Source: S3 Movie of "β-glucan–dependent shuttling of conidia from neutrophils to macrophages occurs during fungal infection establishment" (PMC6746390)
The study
The authors inject fungal spores (conidia) into the trunk muscle of living, anaesthetised zebrafish embryos about 52 h after fertilisation, and film how neutrophils and macrophages behave around them in the first hours.

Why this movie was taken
The Talaromyces marneffei conidia here were killed by freezing before injection, and the fish carry membrane-targeted reporters. Green is EGFP-CaaX in neutrophils (mpx promoter), red is mCherry-CaaX in macrophages (mpeg1 promoter), blue is calcofluor on the conidia. Four clips (A–D) run in series with text cards between; A–C come from one recording. Left: confocal maximum projection (xy), with a yz side view to its right and an xz view below. Right: surface-rendered view of selected cells. The clock in min counts from the start of imaging, about 10 min after injection; stacks typically took about 33 s. Scale bar 10 µm in the last clip. The movie pauses at moments the authors marked with a white arrow.

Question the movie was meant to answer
How do neutrophils, macrophages and dead conidia move and contact one another, and where does each conidium lie relative to the labelled cells over time?

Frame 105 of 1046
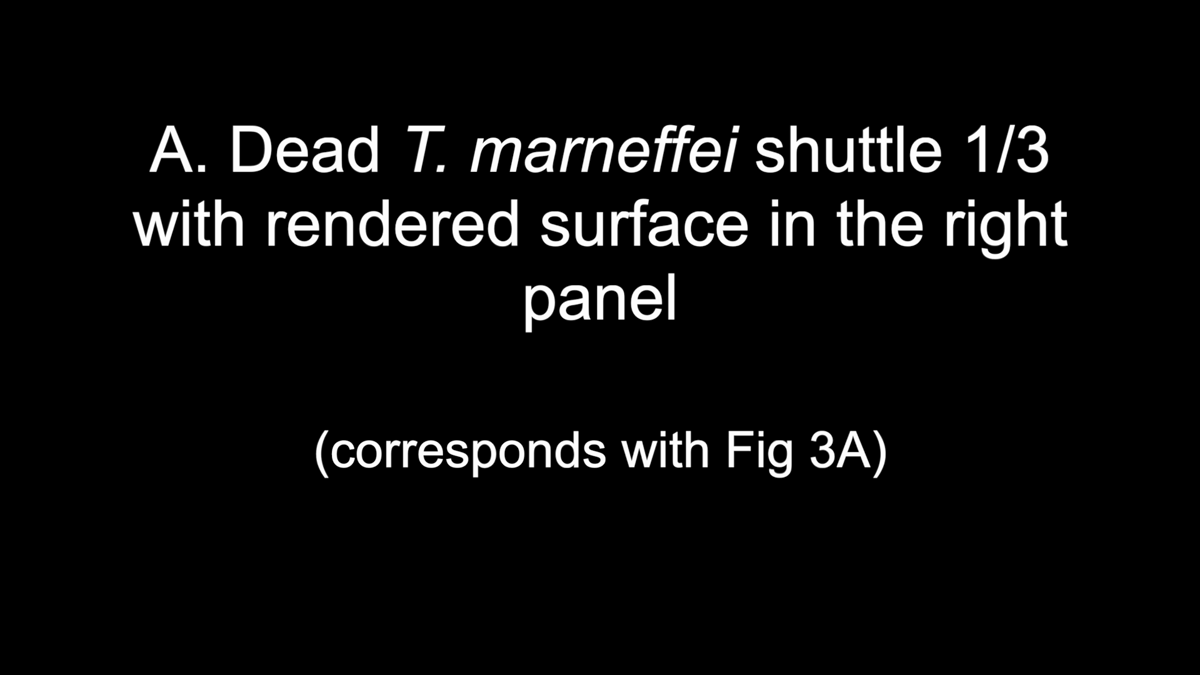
The system is the early innate immune response in zebrafish trunk muscle, where two kinds of phagocyte meet fungal spores. Neutrophils are fast, short-lived amoeboid cells that usually reach a wound or infection first. Macrophages are generally slower and longer-lived, extend broad ruffles and processes, and serve as the main lasting host for *T. marneffei* in other work. Both cells recognise the conidial wall, for example its β-glucans, through surface receptors; actin then drives membrane around the spore and seals it into a phagosome. At about two days old the embryo has no working adaptive immunity, so these cells carry the response.

Freezing has killed these conidia, so they cannot grow or actively drive their own escape, though their wall can still engage receptors. Any directed movement of a spore should therefore come from host cells. CaaX reporters outline each phagocyte's plasma membrane, and calcofluor binds wall chitin and glucan, so the side views can help separate a spore inside a cell from one merely above or below it.

No cells are visible yet: this card announces the first of three dead-conidium "shuttles", the authors' term, which suggests spores passing between phagocytes. Which cell holds the spore, and whether it changes hands, remains to be seen.

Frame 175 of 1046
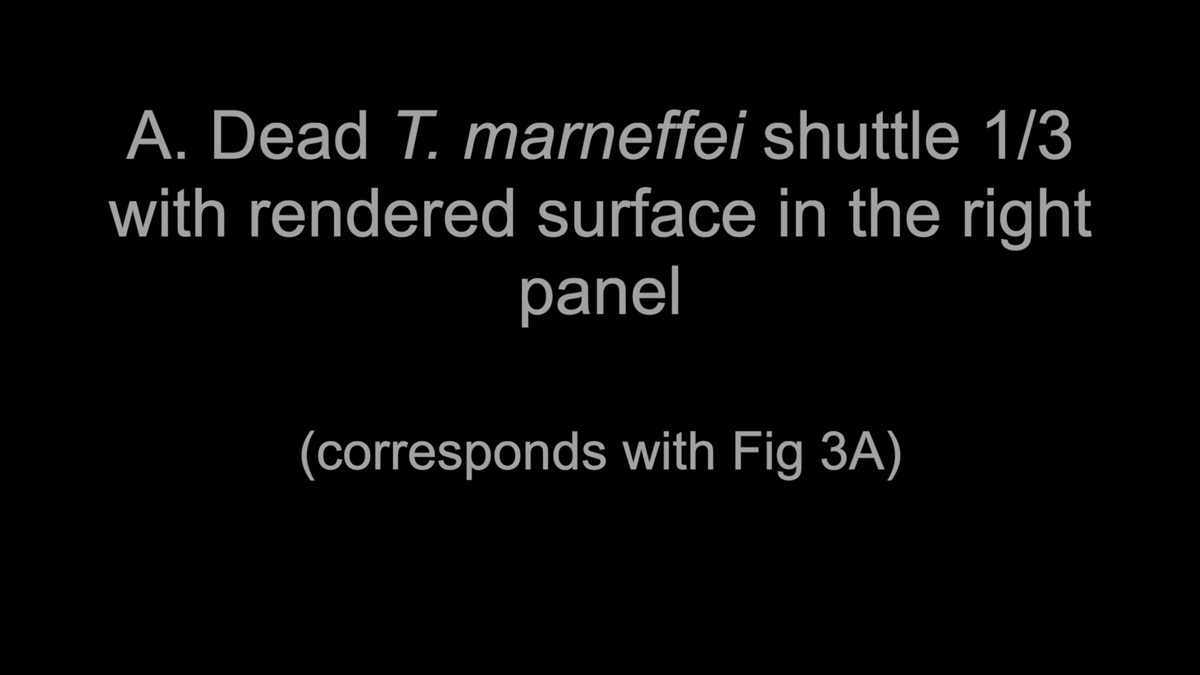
No phagocyte or conidium has come into view yet; the title card is only fading out, so this interval adds nothing about how the cells behave and no biological time can be read from it.

When the clip opens, the test for a true transfer is a sequence: one phagocyte's membrane encloses the conidium, the two cells touch, and the spore then sits within the other cell's membrane while the first cell withdraws. Because the conidium is dead, such a hand-over would have to be driven by the phagocytes and prompted, if by the spore at all, by what its wall still displays. Two simpler explanations need excluding: a spore lying between cells that is merely overlapped in projection, and a spore released into the tissue and later picked up by a second cell. The rendered surfaces help, but they depend on a chosen threshold, so the side views remain the stronger evidence of enclosure.

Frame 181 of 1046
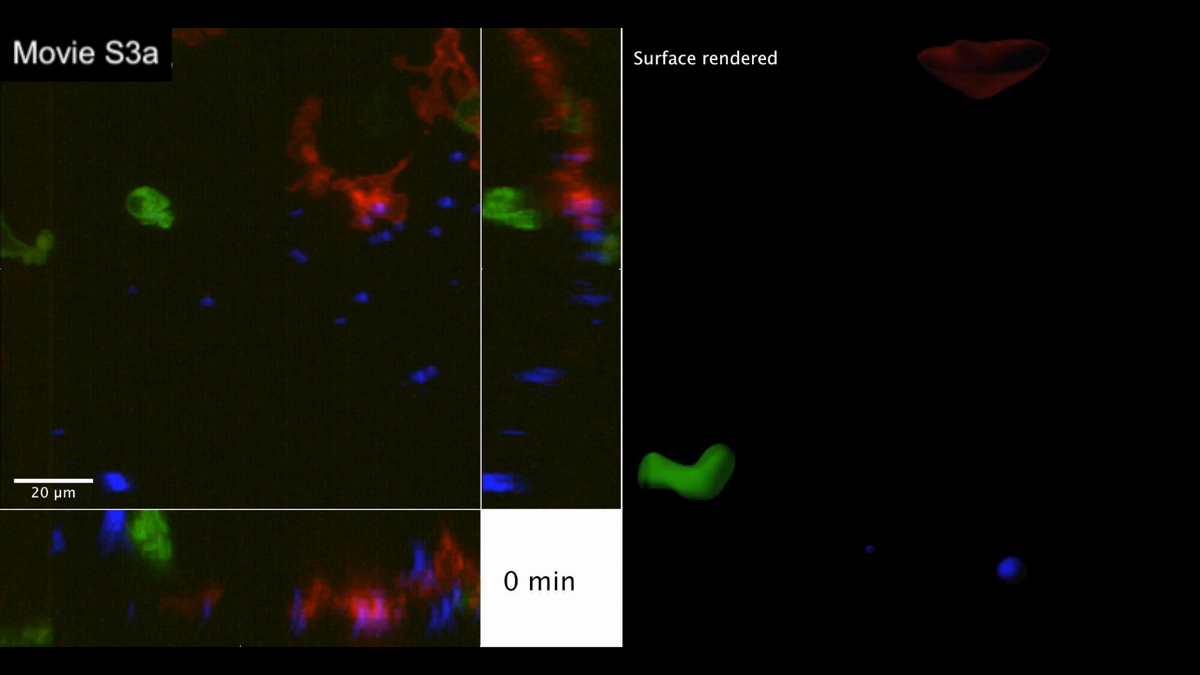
About ten minutes after injection, the muscle already holds both phagocytes, but they engage the spores unequally. A branched macrophage lies among the conidia with its processes spread, and calcofluor coincides with its membrane signal in all three views. At least one spore is therefore probably bound or engulfed, though axial blur stretches each spore in depth and hides whether membrane closes around it. That macrophage may have been patrolling nearby or been drawn in quickly; a single time point cannot say.

Most other conidia lie scattered with no labelled membrane around them. One compact neutrophil sits apart and at a different depth from the macrophage. In the xz view it seems to abut a bright spore clump, but xy puts them roughly 70 µm apart, so this is projection overlap. A dimmer neutrophil, cut by the edge of the field, lies at the depth of most spores and is the one the rendering follows.

The rendered macrophage is not the branched one but a sliver entering at another edge. The selected neutrophil, macrophage and conidia are all separate: no contact or hand-over has begun.

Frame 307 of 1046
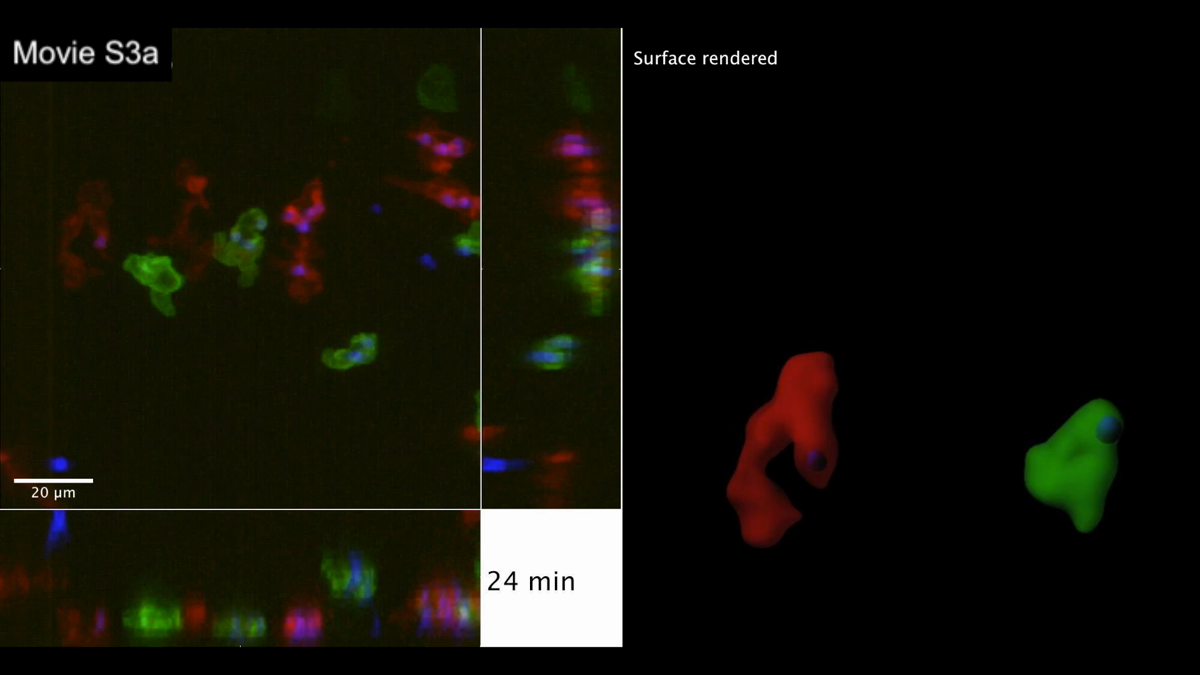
A neutrophil gathers two dead conidia, and one of them then passes to a macrophage. The donor enters from the edge of the field, covers the first spore by 6 min and holds both by 9 min. It crawls on at about 3 µm/min, and by 15 min both spores sit at its trailing end. Meanwhile a macrophage migrates into view, its leading edge advancing more than 20 µm between 12 and 15 min. At 18 min, the arrowed moment, it has stretched a thin process about 20 µm long to the neutrophil's loaded rear, and a spore lies at their junction, mostly within macrophage membrane. By 21 min the cells are about 25 µm apart, each with a spore, and by 24 min the donor overlaps at least one more.

This meets the transfer sequence set out earlier, without a visible free-spore stage, although three-minute steps could miss a brief release and re-uptake. The spore is dead, so host cells must drive the hand-over, probably by local neutrophil exocytosis or by the macrophage nibbling membrane and spore together; no EGFP-CaaX visibly travels with this spore. Elsewhere, more spores now coincide with phagocytes and fewer lie free.

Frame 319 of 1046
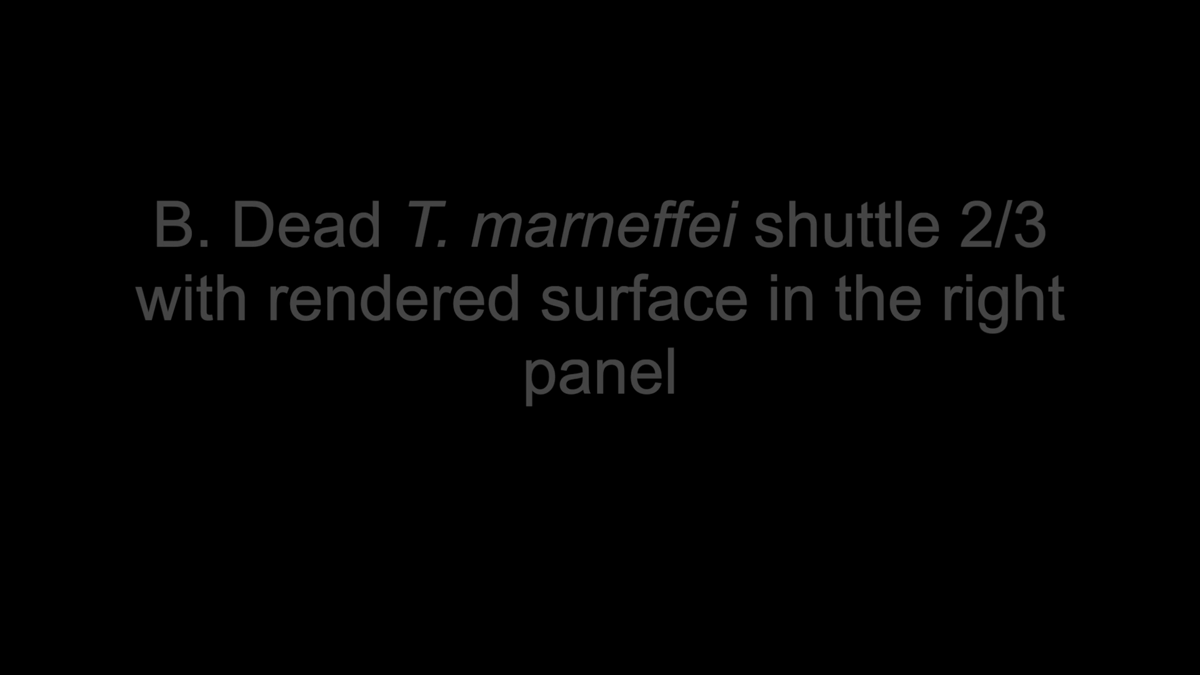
No phagocyte or conidium is visible here: the card only introduces a second dead-spore shuttle, so nothing new can be said about what the cells did after 24 min.

Clip B comes from the same recording as the first, so it shows the same fish and the same patch of infected muscle, and its clock may overlap the one just seen. A second hand-over would show that the exchange was not a single accident between one pair of cells, but it would not be an independent test in another animal. At the last view several neutrophils still overlapped spores, as did nearby macrophages, so possible donors and recipients lay within tens of micrometres of each other. The useful things to follow are whether the spore again goes from neutrophil to macrophage, and whether membrane contact precedes its move.

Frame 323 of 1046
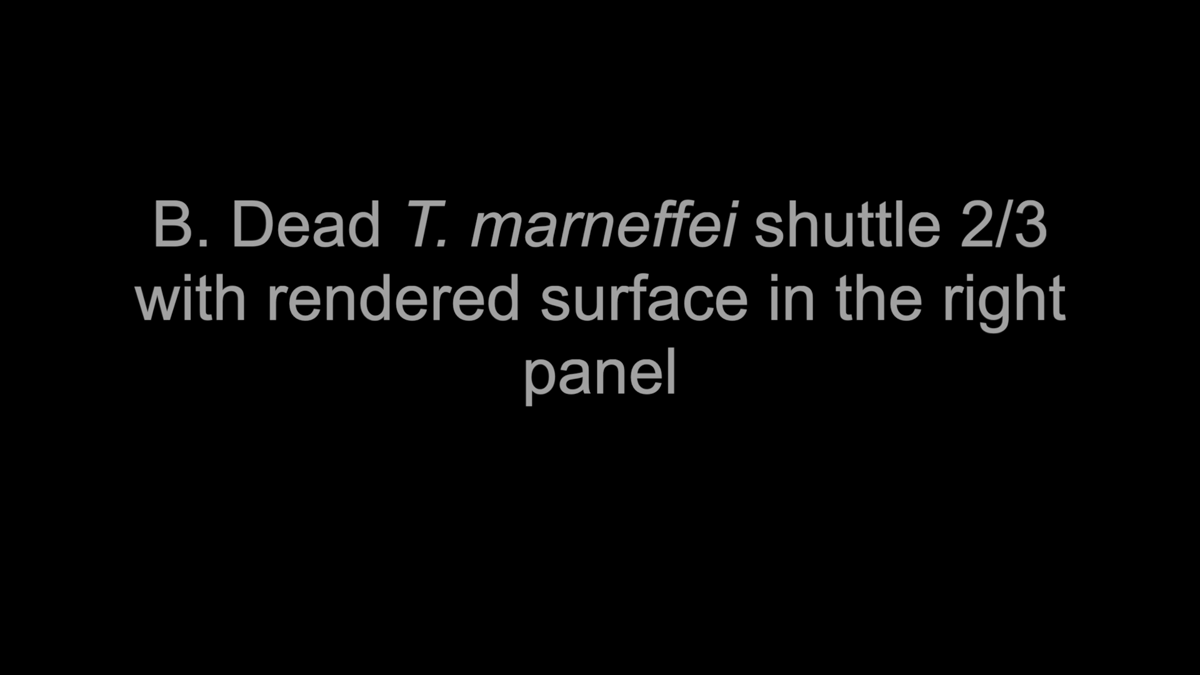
The phagocytes and dead conidia are still out of view behind the title card for the second shuttle, so this interval shows nothing of their behaviour and no biological time can be read from it. The card names a shuttle but not a donor or a recipient, so the direction of any second transfer has to come from the cells themselves.

One point from the first exchange is worth carrying forward. That neutrophil gave up one spore yet kept another, so it probably did not die and spill its contents; a local release or removal at the contact site fits better. If the next donor also stays intact and motile after losing its spore, that reading gains support. If it rounds up or fragments, a macrophage clearing a dying neutrophil together with its cargo becomes the stronger explanation.

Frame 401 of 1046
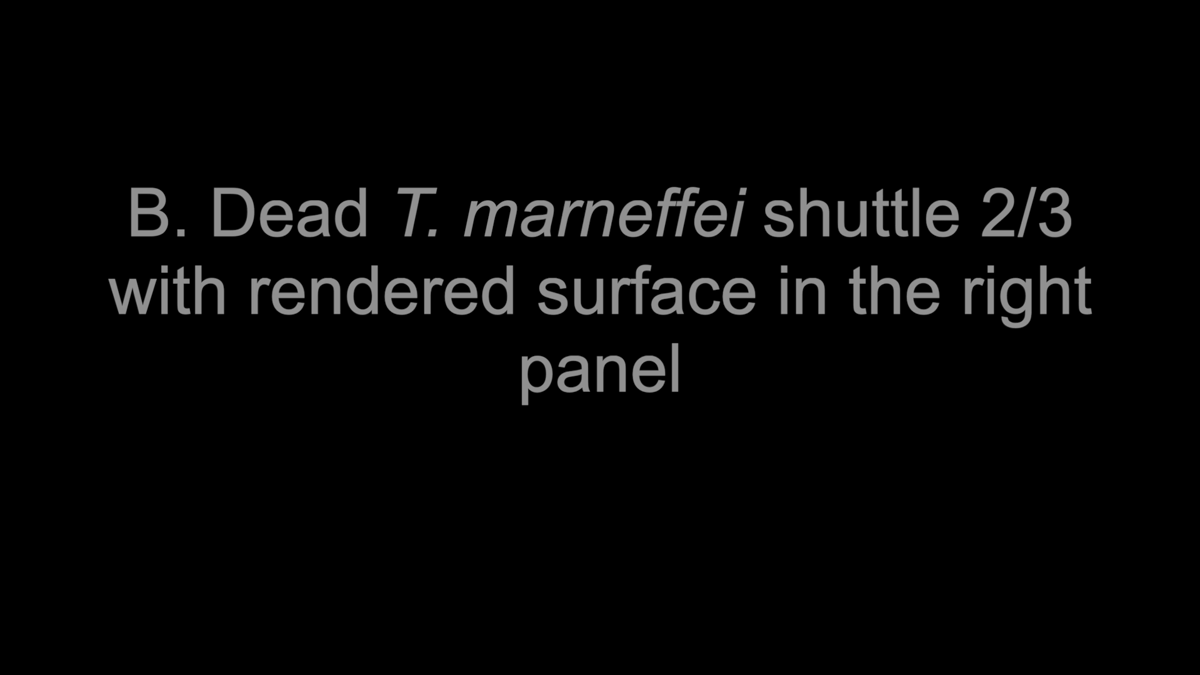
No neutrophil, macrophage or conidium is visible yet, because the title card for the second shuttle only holds and then fades. The interval says nothing about how the cells behaved, and no biological time can be read from it.

When the cells appear, the membrane reporters may help separate the two routes suggested for the first hand-over. If a macrophage nibbles off a piece of neutrophil with the spore inside, some neutrophil EGFP-CaaX could travel with the spore into the macrophage. If the neutrophil instead expels the spore by exocytosis, its phagosome membrane should merge with its own surface, and the spore should arrive with little or no EGFP-CaaX around it. A thin membrane remnant could be too faint to resolve, so absence of that signal would be weaker evidence than its presence.

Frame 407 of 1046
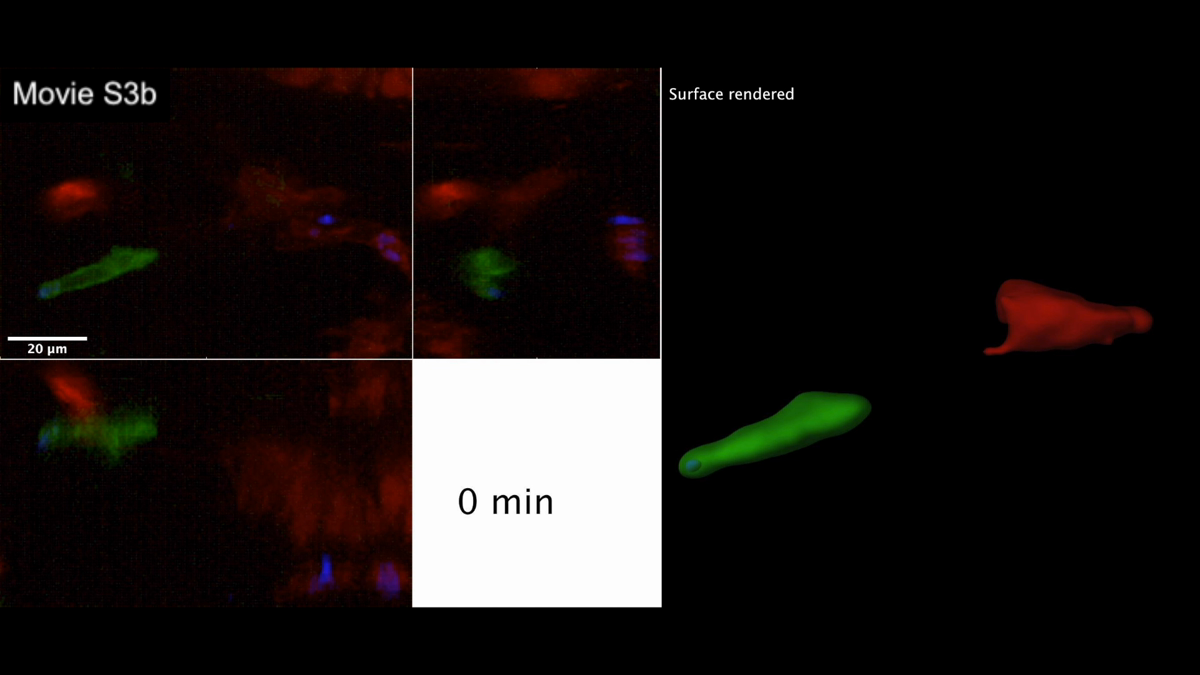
A neutrophil is already holding a dead conidium as the second sequence begins, so the likely donor has been loaded within roughly the first ten minutes after injection, or just as imaging started. The cell is elongated, about 30 µm long, and the spore sits at its narrow end, coinciding with neutrophil membrane in all three views; the rendering places it inside the tip. That end may be the trailing uropod, which would put the cargo at the rear, but one time point cannot show which way the cell is moving.

The rendered macrophage lies nearly 20 µm beyond the neutrophil's broad end, away from the spore, so no contact or hand-over has begun between this pair. A brighter macrophage is closer and seems to touch the neutrophil in xz, but xy shows a clear gap. Other conidia overlap or lie near macrophage membrane deeper in the tissue, so neutrophils and macrophages are probably sampling spores in parallel.

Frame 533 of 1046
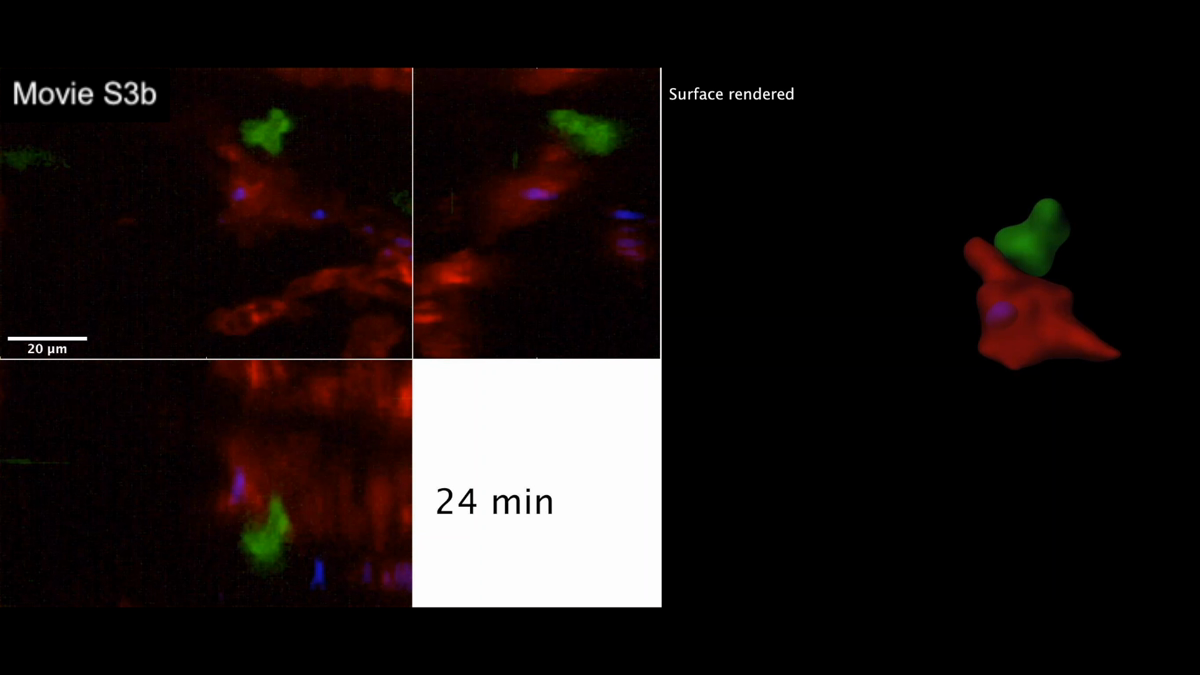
The neutrophil carries its dead conidium to a macrophage and gives it up there, a second transfer in the same direction. It travels about 40 µm in the first 6 min, broad end first, with the spore still at the opposite end; this supports the guess that the cargo rode in the trailing uropod. At 6 min, the arrowed moment, it lies against the macrophage, which has a thin process beside the spore. By 9 min the neutrophil has curled up and the spore juts from its edge. At 12 min only a thin EGFP-CaaX strand joins them, and by 15 min the neutrophil has pulled several micrometres clear.

At 15–18 min the spore lies at the macrophage's margin in weak membrane signal. That signal strengthens by 21 min, and by 24 min the spore lies within macrophage membrane in all three views, so release probably came first and full covering minutes later. No EGFP-CaaX visibly remains on the spore, weakly favouring expulsion over nibbling.

The neutrophil stays intact and lingers beside the macrophage, which argues against clearance of a dying cell. A second macrophage comes against it at 15–18 min without visible exchange. At 3 min a round neutrophil profile appears three times at even spacing, each in one optical section, so it is probably a single cell swept past quickly, perhaps in the bloodstream.

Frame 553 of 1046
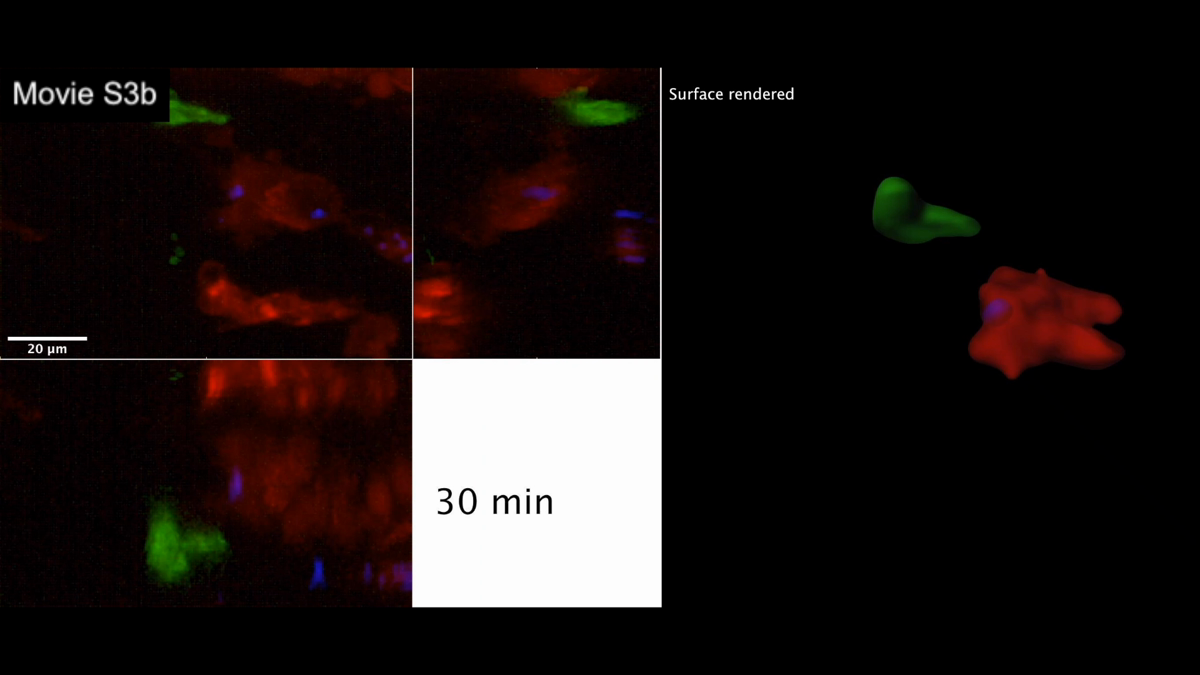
The exchange now ends in clear separation: the macrophage keeps the dead conidium and the neutrophil crawls off empty. The neutrophil stays beside the macrophage through 27 min, bending and reshaping. By 30 min it has moved more than 20 µm, with its broad end leading and a narrow tail trailing toward the macrophage. That pace, about 7 µm/min, and restored polarity show that giving up the spore did not disable it, further weakening the dying-cell explanation.

The spore barely moves and still coincides with macrophage membrane in all three views, so it is probably retained in a phagosome near the cell edge. The macrophage spreads into two lobes around a stationary body. A second, nearly stationary spore overlaps it in xy but lies at a different depth, as it has throughout, so that is not a new uptake. Small EGFP-CaaX flecks near another macrophage lie in a single optical section, far in depth from this neutrophil. Similar thin signals have come and gone between views, so they are probably passing cells or drifting debris rather than lasting neutrophil remains.

